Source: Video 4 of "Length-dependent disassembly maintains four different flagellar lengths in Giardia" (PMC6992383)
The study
Giardia lamblia trophozoites have eight flagella in four pairs (anterior, caudal, posteriolateral, ventral), each pair with its own length. The authors combine live imaging and modelling of flagellar assembly and disassembly to ask how these lengths are maintained.

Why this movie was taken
It is a photobleaching (FRAP) experiment on kinesin-13, a motor that depolymerises microtubules. A live trophozoite expresses kinesin-13 tagged with mNeonGreen, the only marker mentioned; the frames look like inverted greyscale, dark meaning more signal. Cells were attached to a dish, embedded in agarose and imaged by spinning disc confocal at 37°C. A 488 nm laser bleached flagellar tips: per the caption, caudal (left) and posteriolateral (right). Single panel. One frame per second, played at 10x; the clock appears to read minutes:seconds, 00:00 to 02:00, and is described as time post-bleach. Whether the opening frame precedes the bleach is not stated. Scale bar 5 µm.

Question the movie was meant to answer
Does kinesin-13 signal at flagellar tips change after bleaching, and if so how much and how fast?

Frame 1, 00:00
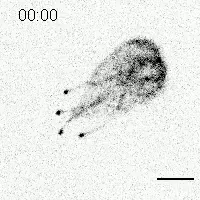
This Giardia trophozoite holds a concentrated pool of kinesin-13 at the ends of its posterior flagella, where the motor could remove tubulin and limit length. Each axoneme starts at a basal body between the nuclei, runs through the cytoplasm and emerges as a membrane-bound flagellum. In other work, intraflagellar transport carries building material to the growing tip, and the tip keeps exchanging tubulin after full length is reached. Steady length therefore requires assembly to balance disassembly, and kinesin-13 is a candidate for the disassembly side.

The cell's broad anterior end faces away from the four visible tips, which by position are the two caudal flagella in the middle and a posteriolateral flagellum on either side. Kinesin-13 forms a compact, intense spot at all four tips but is faint along the shafts between tip and body. A weaker, diffuse pool fills the cell body, denser anteriorly, with a streak along the midline that probably follows the caudal axonemes. The anterior and ventral tips cannot be identified here.

No tip looks depleted, so this is probably the pre-bleach state despite the clock. Bleaching will test whether tip kinesin-13 is stably held or replaced from elsewhere in the cell, and how quickly.

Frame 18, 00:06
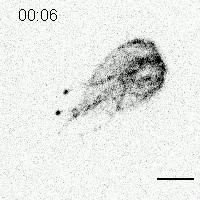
The laser has destroyed most of the fluorescence of kinesin-13 at one caudal tip and the neighbouring posteriolateral tip, so any signal returning there must come from unbleached motor arriving. At 00:01 these tips hold only about 7-8% of their opening signal, which confirms that the opening frame was pre-bleach. The flagella themselves have not been lost: faint kinesin-13 still traces their shafts out toward the old tip positions. The other caudal and posteriolateral tips stay intense, so imaging alone is not erasing the signal, and they serve as internal controls.

A weak return may already be under way. From 00:04 both bleached tips show specks of roughly 10-24% of the opening signal, up from 5-13% over the first three seconds. The first labelled motors therefore seem to arrive within seconds, although a small focus change could contribute, and nearly all of the pool is still missing while the cell body holds plenty of labelled motor. Replacement probably requires kinesin-13 to travel several micrometres along the flagellum, by diffusion or on transport trains, and then bind at the tip; alternatively, bleached motors may still occupy the binding sites.

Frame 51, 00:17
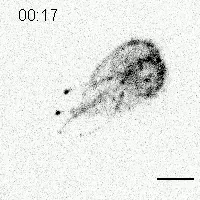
Unbleached kinesin-13 is reaching the bleached tips and has begun to rebuild the pool, but only slowly so far. Both ends carry faint signal throughout these seconds, averaging about 17% of the opening level at the caudal and posteriolateral tips, and still far below the two intact tips. The specks flicker from frame to frame, yet they do not vanish between appearances. The caudal shaft can now be followed almost continuously from the cell body to its tip, so labelled motor is present along the route.

The exposed stretches are only about 3 and 6 µm, and transport trains in Chlamydomonas move at about 2.5 µm per second (PMC11148470). Arrival of the first motors within seconds fits such trips, or diffusion over the same distance. The continuing shortfall then depends more on how much motor enters and is captured, or on how fast bleached motors leave, than on travel time. These frames cannot separate diffusion from train-borne delivery. The cell-body pool shows no clear depletion, and the bleached flagella do not visibly shorten.

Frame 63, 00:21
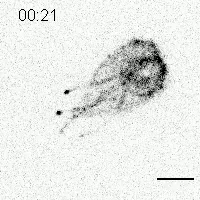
Replacement of kinesin-13 edges forward at the caudal tip over these four seconds and hardly at the posteriolateral one. The caudal end averages about a quarter of its opening signal, up from about a fifth just before, while the posteriolateral end stays near a fifth. Each speck or short streak still varies between frames and stays far below the two intact tips, so single frames hide a gain this small, although the returning signal itself is well above noise.

Inside the cell, kinesin-13 repeatedly marks narrow tracks. One points toward the intact posteriolateral flagellum, another leads toward the caudal pair, and a weaker one runs toward the bleached side. These are probably the cytoplasmic portions of the axonemes, so labelled motor lies along the routes into the flagella and supply is not obviously exhausted. Its presence there does not show directed transport: motor bound to the axoneme or diffusing nearby could look the same, and no particle can be followed outward.

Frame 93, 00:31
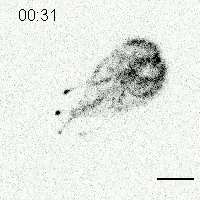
Kinesin-13 is steadily accumulating at both bleached tips, faster at the caudal flagellum than at the posteriolateral one. Over these ten seconds the caudal tip averages about a third of its opening signal and the posteriolateral tip about a quarter. The caudal flagellum repeatedly ends in a small, compact spot, seen again at 00:31, as expected if arriving motors are captured at the tip rather than only spread along the shaft. The posteriolateral tip alternates between a speck, a streak and a diffuse smudge, so its smaller gain shows only when the frames are taken together. Its longer exposed shaft may slow delivery, but slight movement out of focus could also weaken so faint a signal.

Half a minute after bleaching, both tips remain well below their intact partners, which hold their intense pools. An appreciable part of the tip pool therefore turns over within 30 seconds, although most of it has not been replaced. Bleaching probably leaves the dark motors in place and active, so the unchanged flagellar lengths do not test kinesin-13's role in disassembly.

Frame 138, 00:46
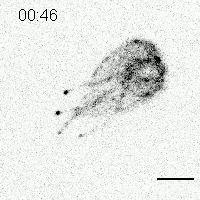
Kinesin-13 is now being captured at the bleached posteriolateral tip as well as the caudal one, and the two pools grow together. The posteriolateral flagellum ends in a small compact spot at 00:33 and 00:38, then again from 00:41 to 00:46, with faint motor along its shaft in several frames. Its tip averages about a third of its opening signal over this interval, up from about a quarter, while the caudal tip reaches almost two-fifths. The longer exposed shaft therefore does not prevent steady capture, though this tip still trails slightly.

Both spots are still clearly fainter than their intact partners. Replacing a third or more of the tip pool within 45 seconds means that kinesin-13 there is exchanging rather than permanently held. The intact tips do not intensify, and the caudal one fades by a few per cent, so the return reflects exchange rather than all tips gaining motor. The bleached flagella keep their lengths, and the cell body retains ample labelled kinesin-13.

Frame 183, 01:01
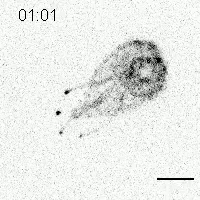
The bleached caudal tip keeps capturing kinesin-13, while its posteriolateral neighbour has paused. The caudal flagellum ends in a compact spot from 00:51 through 01:01, several times denser than the shaft leading to it, and its pool rises from about two-fifths of the opening signal toward a half. The posteriolateral flagellum varies between a small spot and a faint streak, and its pool stays near a third, with no clear increase since 00:46. Its tip may be shifting slightly through focus, which makes a real difference between the two hard to prove.

After a minute, both tips still hold less labelled motor than their intact partners. Tip kinesin-13 is therefore exchangeable, with roughly a third to a half of the pool replaced. Labelled motor still marks the cytoplasmic tracks, including a short one toward the bleached posteriolateral flagellum at 00:48-00:51, so an absolute lack of motor in the cell is an unlikely limit. Slow entry, capture or release of bleached motors all remain possible. The flagella show no clear length change.

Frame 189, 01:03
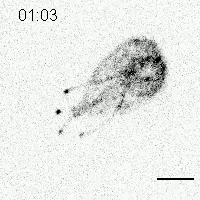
Labelled kinesin-13 marks the cytoplasmic route to the bleached posteriolateral flagellum unusually clearly, about as strongly as in the first seconds after the bleach. The short track there, a faint patch at 01:01, is denser at 01:02. By 01:03 it is a beaded line that reaches the cell margin and lines up with the faint exposed shaft, which supports the earlier reading that these tracks are the internal parts of the axonemes. Unbleached motor therefore lies along the whole route to this flagellum, including near its exit from the cell body.

This is probably not a burst of delivery. The pattern around the clear area in the anterior cell body changes at the same time, so the axoneme may simply have come into better focus, and no bead can be followed outward. Neither bleached tip changes measurably in these two seconds: the caudal one holds near half of its opening signal and the posteriolateral one near a third. With motor present along the route, the slow step is more likely entry, capture or exchange at the tip than a missing supply.

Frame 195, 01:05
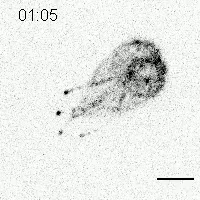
Tip kinesin-13 shows no measurable gain over these two seconds, too short an interval for an exchange that takes tens of seconds. The bleached caudal and posteriolateral flagella still end in small spots, near a half and a third of their opening signal, and neither flagellum visibly changes length.

The cytoplasmic track to the bleached posteriolateral flagellum loses its beaded look by 01:05 but weakens only slightly, while the track to the intact posteriolateral flagellum sharpens at 01:04 and stays visible. Such small second-to-second shifts fit slight focus changes or sampling of sparse motors better than a batch being delivered.

Along the outer part of the bleached posteriolateral flagellum, kinesin-13 goes from a faint continuous line at 01:04 to one or two separate specks behind the tip at 01:05. These could be motors bound to the axoneme, diffusing or riding transport trains, but one frame per second is too slow to link them into a path.

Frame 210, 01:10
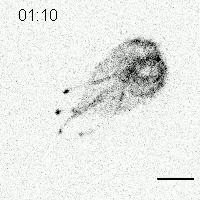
Kinesin-13 is present along the exposed shaft of the bleached caudal flagellum, yet its tip pool does not grow over these five seconds. From 01:06 the motor forms a thin, nearly continuous line from the cell body to the tip, and at 01:10 it ends in a small spot about five times denser than the shaft. The intact tips exceed their own shafts by more still. The shaft population is therefore sparse, and the large reserve that accumulates at a tip is what is only partly replaced.

The bleached posteriolateral flagellum shows the same shortfall: motor intermittently traces its shaft, at 01:06 and 01:09, but its tip varies between a streak and a speck and holds about a third of its opening signal.

If motor only diffused outward and was captured at the tip, shaft signal should fall toward the tip. Taken over the movie so far, the posteriolateral shaft does the opposite: its outer 1-2 µm holds more motor than its middle. A depolymeriser carried outward by transport would make such a gradient, as modelled for Giardia (PMC7744062), but a flagellum lying flatter in focus near its end could look the same. Neither flagellum visibly changes length.

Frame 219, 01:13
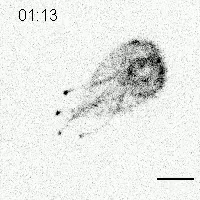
Unbleached kinesin-13 now marks the bleached posteriolateral flagellum along almost its whole exposed length, yet its tip holds only about two-fifths of what it held before bleaching. The motor appears on the outer shaft at 01:10, in broken stretches at 01:12, and by 01:13 as a thin line from near the cell margin to a small terminal spot. The line does not extend outward step by step, so this is probably sparse motor on a shaft lying flatter in focus, not an advancing front.

Inside the cell, the track to this flagellum ends in a denser patch near the exit at 01:11 and again at 01:13. In companion movies of this study, the transport protein IFT81 gathers strongly at the flagellar pores, where axonemes leave the cytoplasm; kinesin-13 might queue there too, but the patch is barely above flicker.

The bleached caudal tip remains a compact spot near half of its opening strength, with no clear gain. All four tips shift slightly together, so the cell has moved and no flagellum has visibly changed length.

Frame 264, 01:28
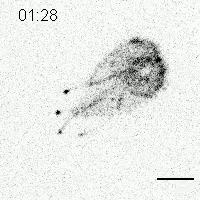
Both bleached tips regain kinesin-13 over these 15 seconds. The caudal tip climbs from a little under half of its opening signal to nearly 60% at 01:25-01:28, with motor along the shaft behind it, yet the intact caudal tip is still far stronger. Both caudal axonemes run close together through the same cytoplasm, so they probably share a supply. The remaining contrast more likely reflects a tip pool built up over a long time and only partly exchanged than poorer access to motor.

The bleached posteriolateral tip, which held about a third for most of the preceding half minute, averages just over two-fifths, although single frames still alternate between a speck and a short streak. Its internal track ends in a denser patch at 01:20, which has faded by 01:28. The patch therefore comes and goes, and with the tip pool rising only gradually there is no sign of a batch being released from the flagellar pore; focus changes or sparse motor can explain it. Neither flagellum visibly changes length.

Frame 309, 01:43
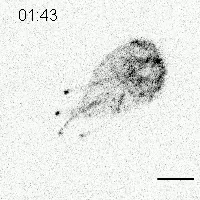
The bleached caudal tip holds its late gain for most of these 15 seconds and then dims with the intact caudal tip, so the dip at the end is probably focus rather than lost motor. Until about 01:40 its spot averages nearly 60% of the opening signal. At 01:41-01:43 it drops below half while the intact caudal tip, which was never bleached, weakens in the same frames. The posteriolateral tip stays near two-fifths as a speck or short streak, although its outer shaft is traced in several frames and almost to the cell margin at 01:35. Neither pool is clearly still rising, so exchange may be slowing toward a plateau.

The internal track to the intact posteriolateral flagellum is sharp until 01:35 and faint by 01:43, yet its tip stays intense. A tip pool that turns over in tens of seconds would not follow second-to-second changes in its route, though a slight tilt of the cell could also hide the track. By 01:43 the opposite track, toward the bleached flagellum, is sharp again with no gain at its tip. No flagellum visibly changes length.

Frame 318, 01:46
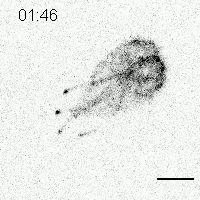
The motor on the posteriolateral shafts looks similar on the bleached and intact sides, while the tip pools still differ about twofold. At 01:46 kinesin-13 can be followed along nearly the whole intact posteriolateral route, from beside the anterior clear area through a denser patch at the cell margin and along a faint exposed shaft to its intense tip. The outer shaft of the bleached posteriolateral flagellum is traced about as strongly, but ends in only a small spot. This shaft already carried similar signal in the first seconds after the bleach, so its motor was probably largely spared by a laser aimed at the tip, or replaced at once. The reserve held at the tip is what remains only partly replaced.

The patch at the intact flagellum's exit shows that such patches are not peculiar to a refilling flagellum. The intact-side track sharpens as the opposite track fades and the anterior pattern shifts, so the cell has probably tilted slightly rather than redirected its motor. The bleached caudal tip shows no clear gain, and no flagellum visibly changes length.

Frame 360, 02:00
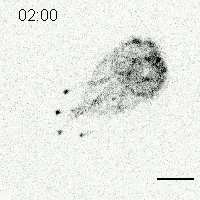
Two minutes after bleaching, kinesin-13 at the flagellar tips has proved readily exchangeable, with about half of the caudal pool and two-fifths of the posteriolateral pool replaced. Both bleached flagella now end in compact spots, several times stronger than the bare specks of the first seconds yet well below the intact tips. The caudal spot is densest at 01:55 and weaker by 02:00, while the posteriolateral one tightens from a streak at 01:53-01:57 to a spot at 02:00. These late changes are no larger than earlier flicker, and neither pool has clearly risen over the last half minute, so recovery has slowed. The intact caudal tip has meanwhile faded by nearly a fifth, through imaging or focus, which could hide a slow further gain.

The internal tracks and exposed shafts fade in and out on both sides, probably through focus, and the cell body still holds ample motor. Slow entry, capture or release therefore remain likelier limits than a lack of motor. Saturation of the intact spots makes these fractions upper estimates.

No flagellum visibly changes length, but this says little about balance: Giardia flagella lengthen by only about a micrometre per hour even after taxol treatment (PMC7744062), so two minutes would add a few hundredths of a micrometre. The tips thus renew their depolymerising motor far faster than length can change; this experiment does not test whether kinesin-13 sets the balance.

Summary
This Giardia trophozoite keeps a reserve of kinesin-13, which can remove tubulin from microtubule ends, at the tips of its caudal and posteriolateral flagella. Motor is sparse along the shafts, with a larger diffuse pool in the cell body. In other work, transport trains bring building material to flagellar tips, and steady length requires assembly to match disassembly.

All four tips are intense at 00:00. By 00:01 the laser has removed over 90% of the signal from one caudal tip and its neighbouring posteriolateral tip, so signal returning there must come from unbleached motor. Faint specks are present from about 00:04. By about 00:30 the caudal tip has regained about a third of its signal and the posteriolateral tip about a quarter; by one minute they hold nearly a half and a third. Both gain again up to about 01:28, then fluctuate, and at 02:00 they remain below the intact tips. The outer posteriolateral shaft keeps its faint signal throughout, so the bleach mainly hit the tip reserve. Tip kinesin-13 therefore exchanges over tens of seconds; entry, capture or release could each limit it.

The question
The movie answers this for one tip of each type. Kinesin-13 signal returns from about 7-8% of the opening level at 00:01 to about 55% at the caudal tip and 40% at the posteriolateral tip by the end. Half of the recovery seen takes roughly 30 seconds, or about 40-50 seconds after allowing for slow fading of the intact tips. This agrees with the recovery time of about a minute cited for Giardia kinesin-13 (PMC7744062). The intact caudal tip loses nearly a fifth and the intact posteriolateral tip a few per cent, so imaging alone did not produce the loss, and the return is not a general brightening.

The fractions are upper estimates, because the intense spots are partly saturated and only one pre-bleach image exists. Recovery slows in the last half minute, but fading and focus changes prevent a firm plateau. The movie does not show whether diffusion or transport trains delivered the motor. Nor does constant length over two minutes show balance, since flagella grow by only about a micrometre per hour even after taxol treatment (PMC7744062).

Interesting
1. The caudal tip, with about 3 µm exposed, recovers further than the posteriolateral tip, with about 6 µm exposed. Distance, tip capacity or focus could explain this. The difference is clear in this cell, but its cause is not, with one tip of each type. Calibrated FRAP across many cells and all flagellar pairs would test whether exchange depends on length.

2. On the posteriolateral shafts, motor is denser near the tip than farther back, bleached and intact alike. Outward transport with diffusion back would give such a gradient (PMC7744062), but a shaft rising out of focus would too. Confidence is low to moderate. Volume imaging with an axoneme marker would distinguish these.

3. Several compact kinesin-13 foci persist in the cell body: one at the anterior margin throughout, and a small isolated one in the posterior cytoplasm between the caudal axonemes and the bleached posteriolateral axoneme. They might mark an anterior flagellar exit, a disc edge, or part of a ventral flagellum beneath the cell. Their persistence is fairly certain, their identity is not. Averaging frames also shows slightly denser motor where both caudal axonemes leave the cell; at the posteriolateral exits this is less consistent. Co-labelling with axoneme, disc and transport-train markers would identify them, and bleaching them would test their turnover.

